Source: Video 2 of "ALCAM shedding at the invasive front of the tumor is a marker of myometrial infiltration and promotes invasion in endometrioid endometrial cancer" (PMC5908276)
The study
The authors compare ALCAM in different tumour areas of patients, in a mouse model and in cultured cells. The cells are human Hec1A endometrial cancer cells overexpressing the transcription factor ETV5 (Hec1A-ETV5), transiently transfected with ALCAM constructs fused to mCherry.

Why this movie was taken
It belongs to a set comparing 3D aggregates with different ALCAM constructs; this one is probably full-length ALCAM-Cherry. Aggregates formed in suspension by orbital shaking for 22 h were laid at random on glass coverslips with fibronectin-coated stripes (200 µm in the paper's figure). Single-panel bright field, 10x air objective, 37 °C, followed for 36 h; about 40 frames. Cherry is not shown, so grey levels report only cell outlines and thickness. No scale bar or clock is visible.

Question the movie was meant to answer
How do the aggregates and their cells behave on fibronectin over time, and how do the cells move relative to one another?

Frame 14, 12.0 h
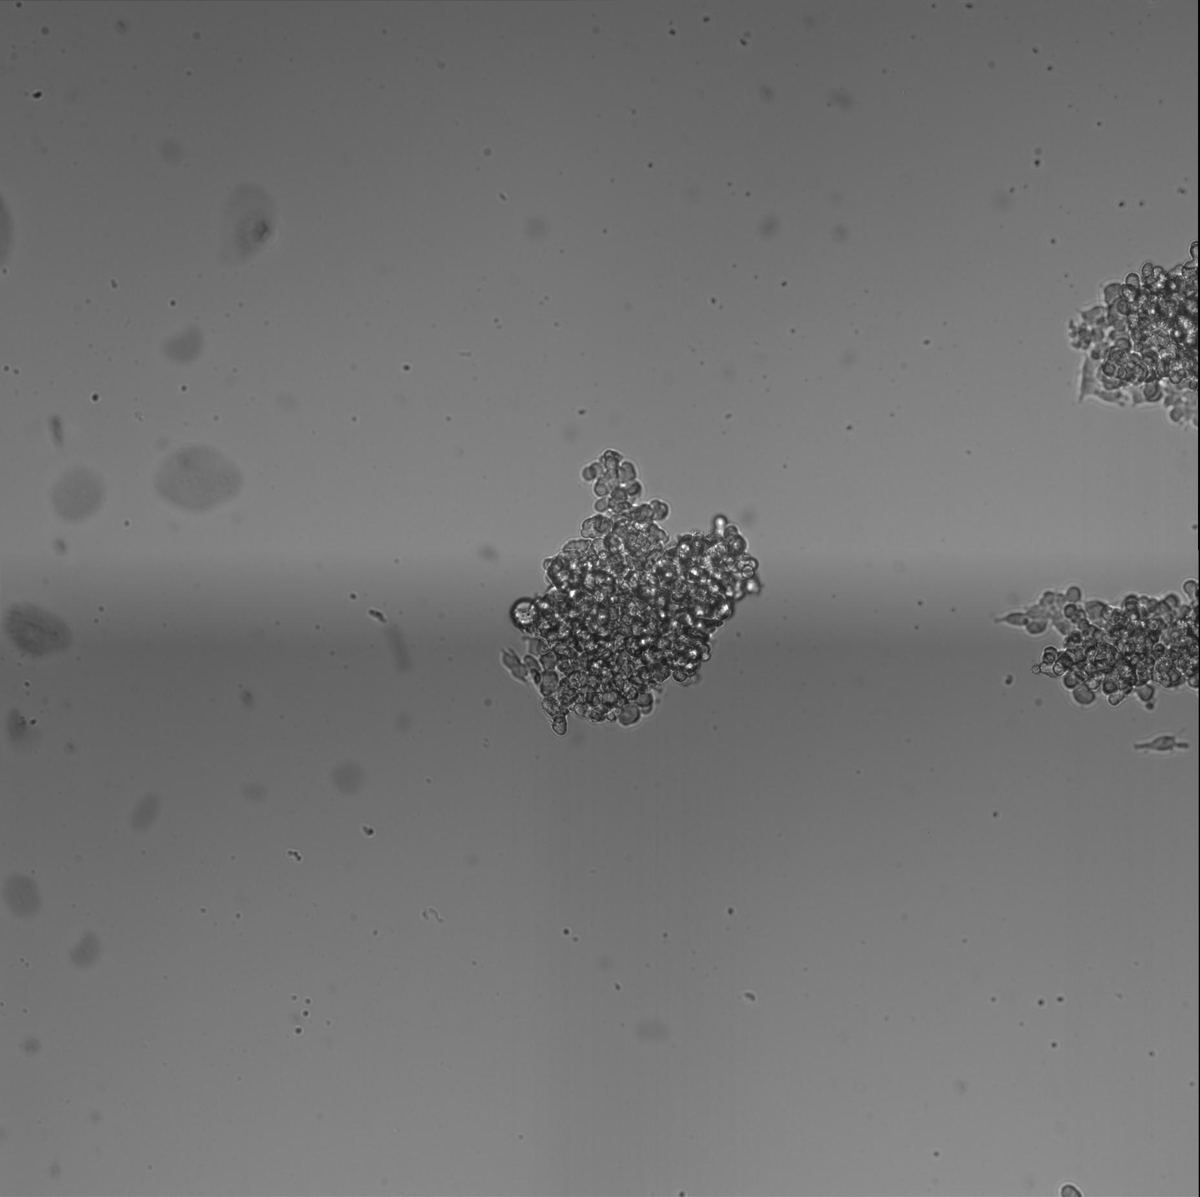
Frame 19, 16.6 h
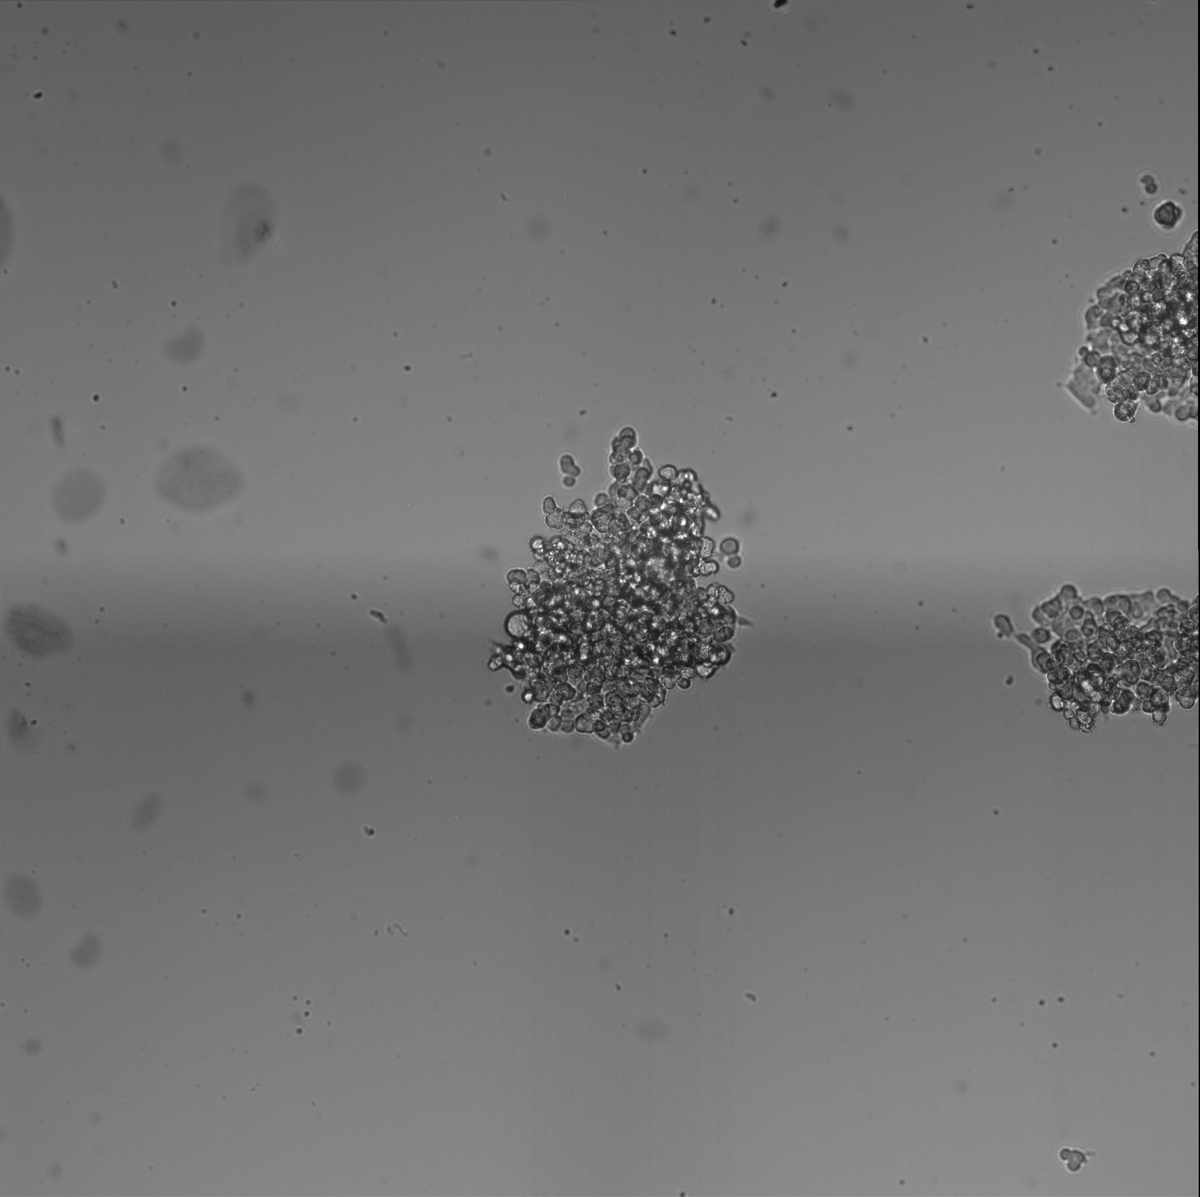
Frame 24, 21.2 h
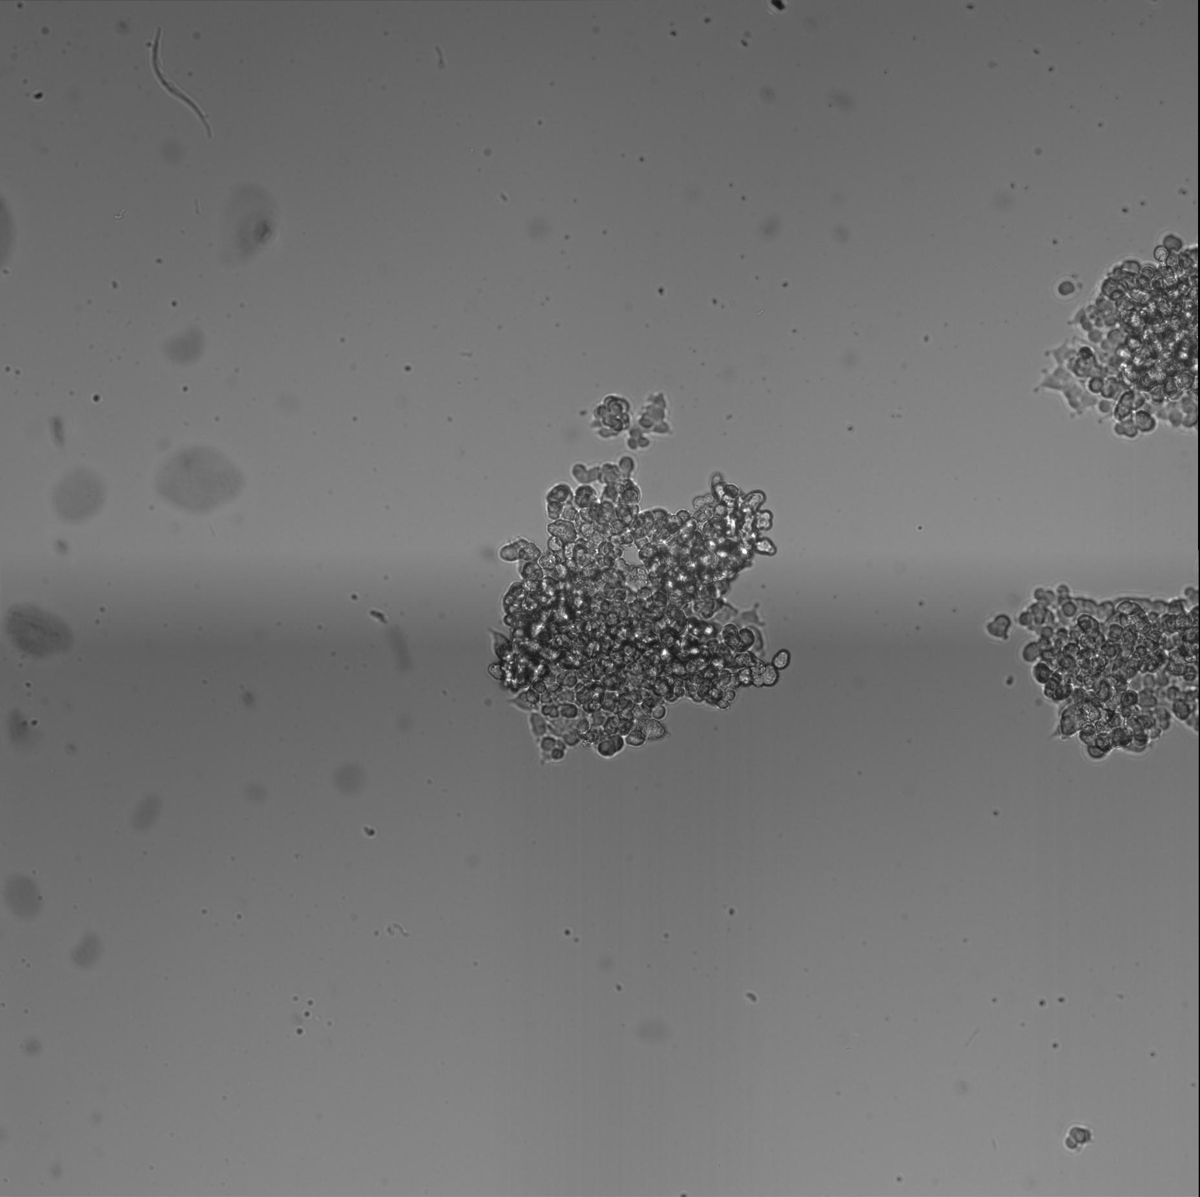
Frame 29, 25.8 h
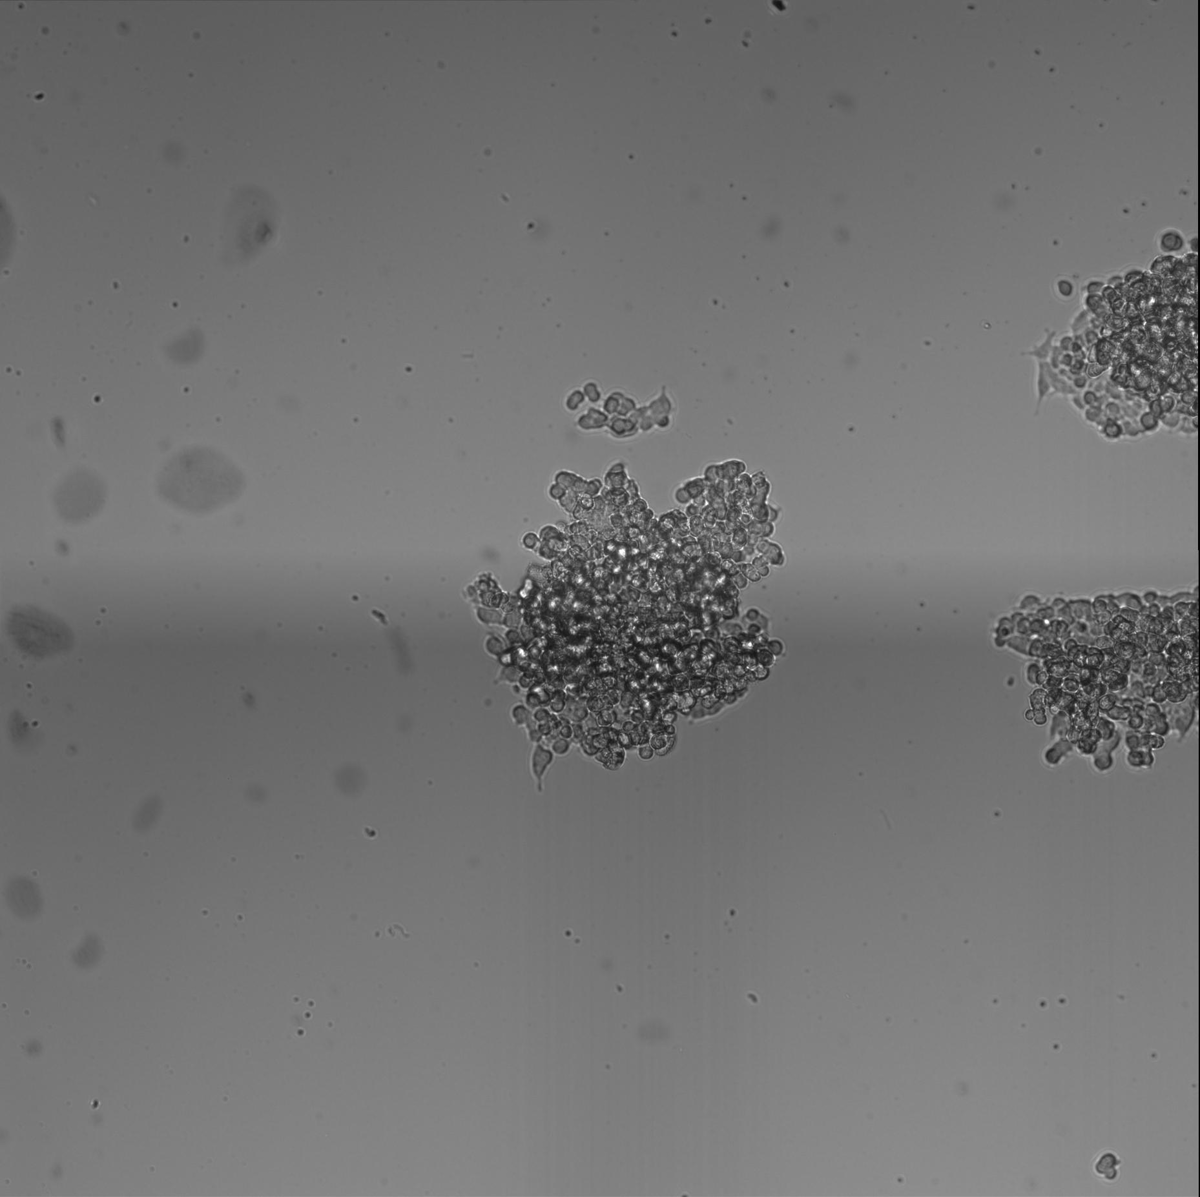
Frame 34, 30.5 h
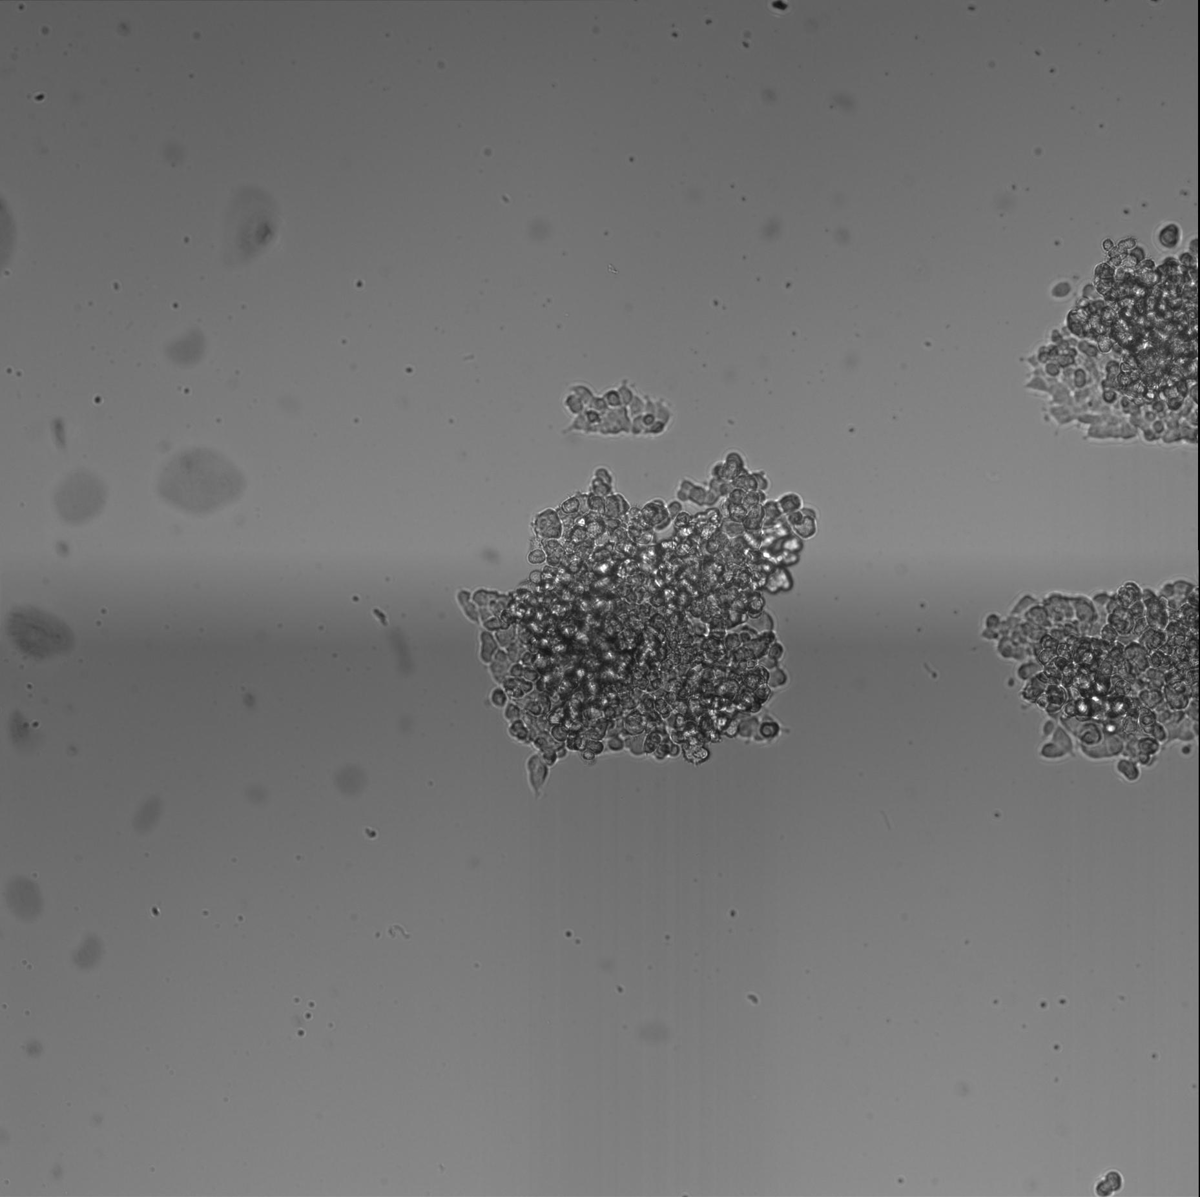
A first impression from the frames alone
Pointed and leading cells arise mostly at the two inferred borders of one fibronectin stripe. Seen in frames: the leader at the lower right (from about 12 h), the pointed process on the facing side of the central aggregate (14.8-16.6 h), the flattened cells in its notch (21.2 h) and its left corner (from about 27.7 h) all lie at nearly the same level. That level is just inside the later straight upper margin of the lower-right aggregate. The only spindle-shaped escapee (12-14.8 h) lies parallel to the lower limit, nearly at its level, and moves along it by roughly two cell diameters. Established knowledge: cells on adhesive patterns concentrate adhesions and polarise along pattern edges. Inference: the stripe border may both create leaders and steer them, so leader identity would be set by substrate geometry as much as by ALCAM. This goes beyond the notes, which use the stripes only as limits to spreading.

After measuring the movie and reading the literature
Leading cells show no preference for stripe borders
Some pointed cells sit about one cell inside the edge of the sticky stripe, but 8 of the 15 that we counted lay in its middle half, so this movie does not show that leaders arise mostly at the borders.

What could not be tested comes first. The fibronectin is unlabelled, there is no uniform-fibronectin control, and the pointed cells were counted by eye without blinding. Borders are inferred from where cells stop.

The first reader proposed that pointed and leading cells arise mostly at the two borders of one stripe, which would then choose and steer leaders. The borders are believable: two aggregates share a lower limit, one has a straight top, and the aggregate above ends on a second straight line. The listed cells are real. The lower-right leader, right-hand process, notch cell and left corner lie within about 30 px of the upper border, and one detached spindle cell runs along the lower one.

The word "mostly" fails. Along all free fronts, 7 of 15 pointed cells lay in the outer half of the stripe and 8 of 15 in the inner half. A second test cut four fronts into fifths at nine times: the foremost point was in an outer fifth in 13 of 36 cases, with 2 ties, where chance gives about 14. All 13 were in the upper fifth. The longest-lasting leader, in the upper-right aggregate that the reader left out, stayed 55-62 px from its visible border for about 14 hours.

Landing position may explain the main example. The lower-right aggregate settled in the upper part of its stripe, so its upper row began ahead; over the whole movie the border bins advanced about 70 px and those below 93-104 px. This is inference, and part of the data goes against it: from frame 9 the advance is even, and between frames 12 and 16 the upper fifths moved faster than the third.

The sister movies are mixed. In s004 the right front ends 80-110 px further ahead in mid-stripe, yet its left front led at an outer fifth at frames 10 and 26. In s002 a file of cells ran ahead along one border at frame 16, but its fronts could not be measured after frame 8. There, 39 of 65 elongated isolated objects lay nearly perpendicular to the stripes, which hints at unplanned tracks; Figure 4D shows such files uncommented.

The passages read do not discuss leader position. The nearest paper opened found that tip number scales with strip width.

Conclusion: single cells and files can follow a border for some hours, as is known, but in four fronts of this movie leaders show no overall preference for it. Cause and any role of ALCAM remain untested.

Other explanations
Stripe border creates and steers leaders (first reader). Needed tests: labelled stripes, uniform fibronectin, many fields; none can be run here. For: 7 of 15 pointed cells near a border; 1 of 1 detached spindle follows it; border-led moments in s002 and s004. Against: 8 of 15 in the inner half; outer-fifth lead no more than chance (13-15 of 36); a spindle at x about 540 points across the border in frames 20-40. As a main cause about 10%; occasional guidance of single cells or files along a border is more likely than that, and not excluded.

Corner geometry (curved margin where the front meets the border). For: the upper-left corners of two aggregates lead for hours. Against: lower corners never lead (0 of 36). About 15%; landing nearer the upper border would look the same.

Hidden tracks perpendicular to the stripes. For: in s002, 39 of 65 linked elongated objects lie within 15 degrees of vertical, with repeated x positions. Against: s004 shows 4 of 42 (many are debris, so this is weak); in main only a few tips point that way. About 5% as the explanation in main; unlabelled, so untested even in s002.

Artefact. The fixed dark band overlaps the upper border and lowers contrast; drift is too small. It does not explain the listed cells.

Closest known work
Nearest opened: PMC4776176, endothelial sheets on adhesive strips. Tip number rises linearly with strip width, about one per 250 um; migration rate independent of width from 75 um up. Same: leaders at the free front of confined strips. Differs: endothelial monolayers, no ALCAM; no edge-set leaders in the passages read. Nothing is left as new from the present finding.

PMC11285874 (opened): aggregates on adhesive micropatterns; within about 15 um of the boundary, protrusions point outward and retract. Differs: closed patterns on gels.

PMC4831833 (opened): MDCK leaders every 125 um from the vertex; corners no faster than sides. Differs: release from stencils, not adhesive stripes.

Not opened: PMC7930019 (abstract), HEK cells elongate on fibronectin stripes; PMC6110746 (abstract), followers select leaders.

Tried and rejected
First tip detector: missed the known leaders, dropped. Second: weak support only. Isolated-cell census in s004: 12 objects, too few. Orientation counts in s004 and main: mostly debris. Front profiles in s002: neighbouring cells and the window limit fill the bins, so only the right front at frames 6 and 8 is readable, and it is flat (743-747 in four fifths, 736 at the top; 756-771). s004 left front after frame 26: merges with the neighbouring aggregate (values at the 216 px window limit), not used.

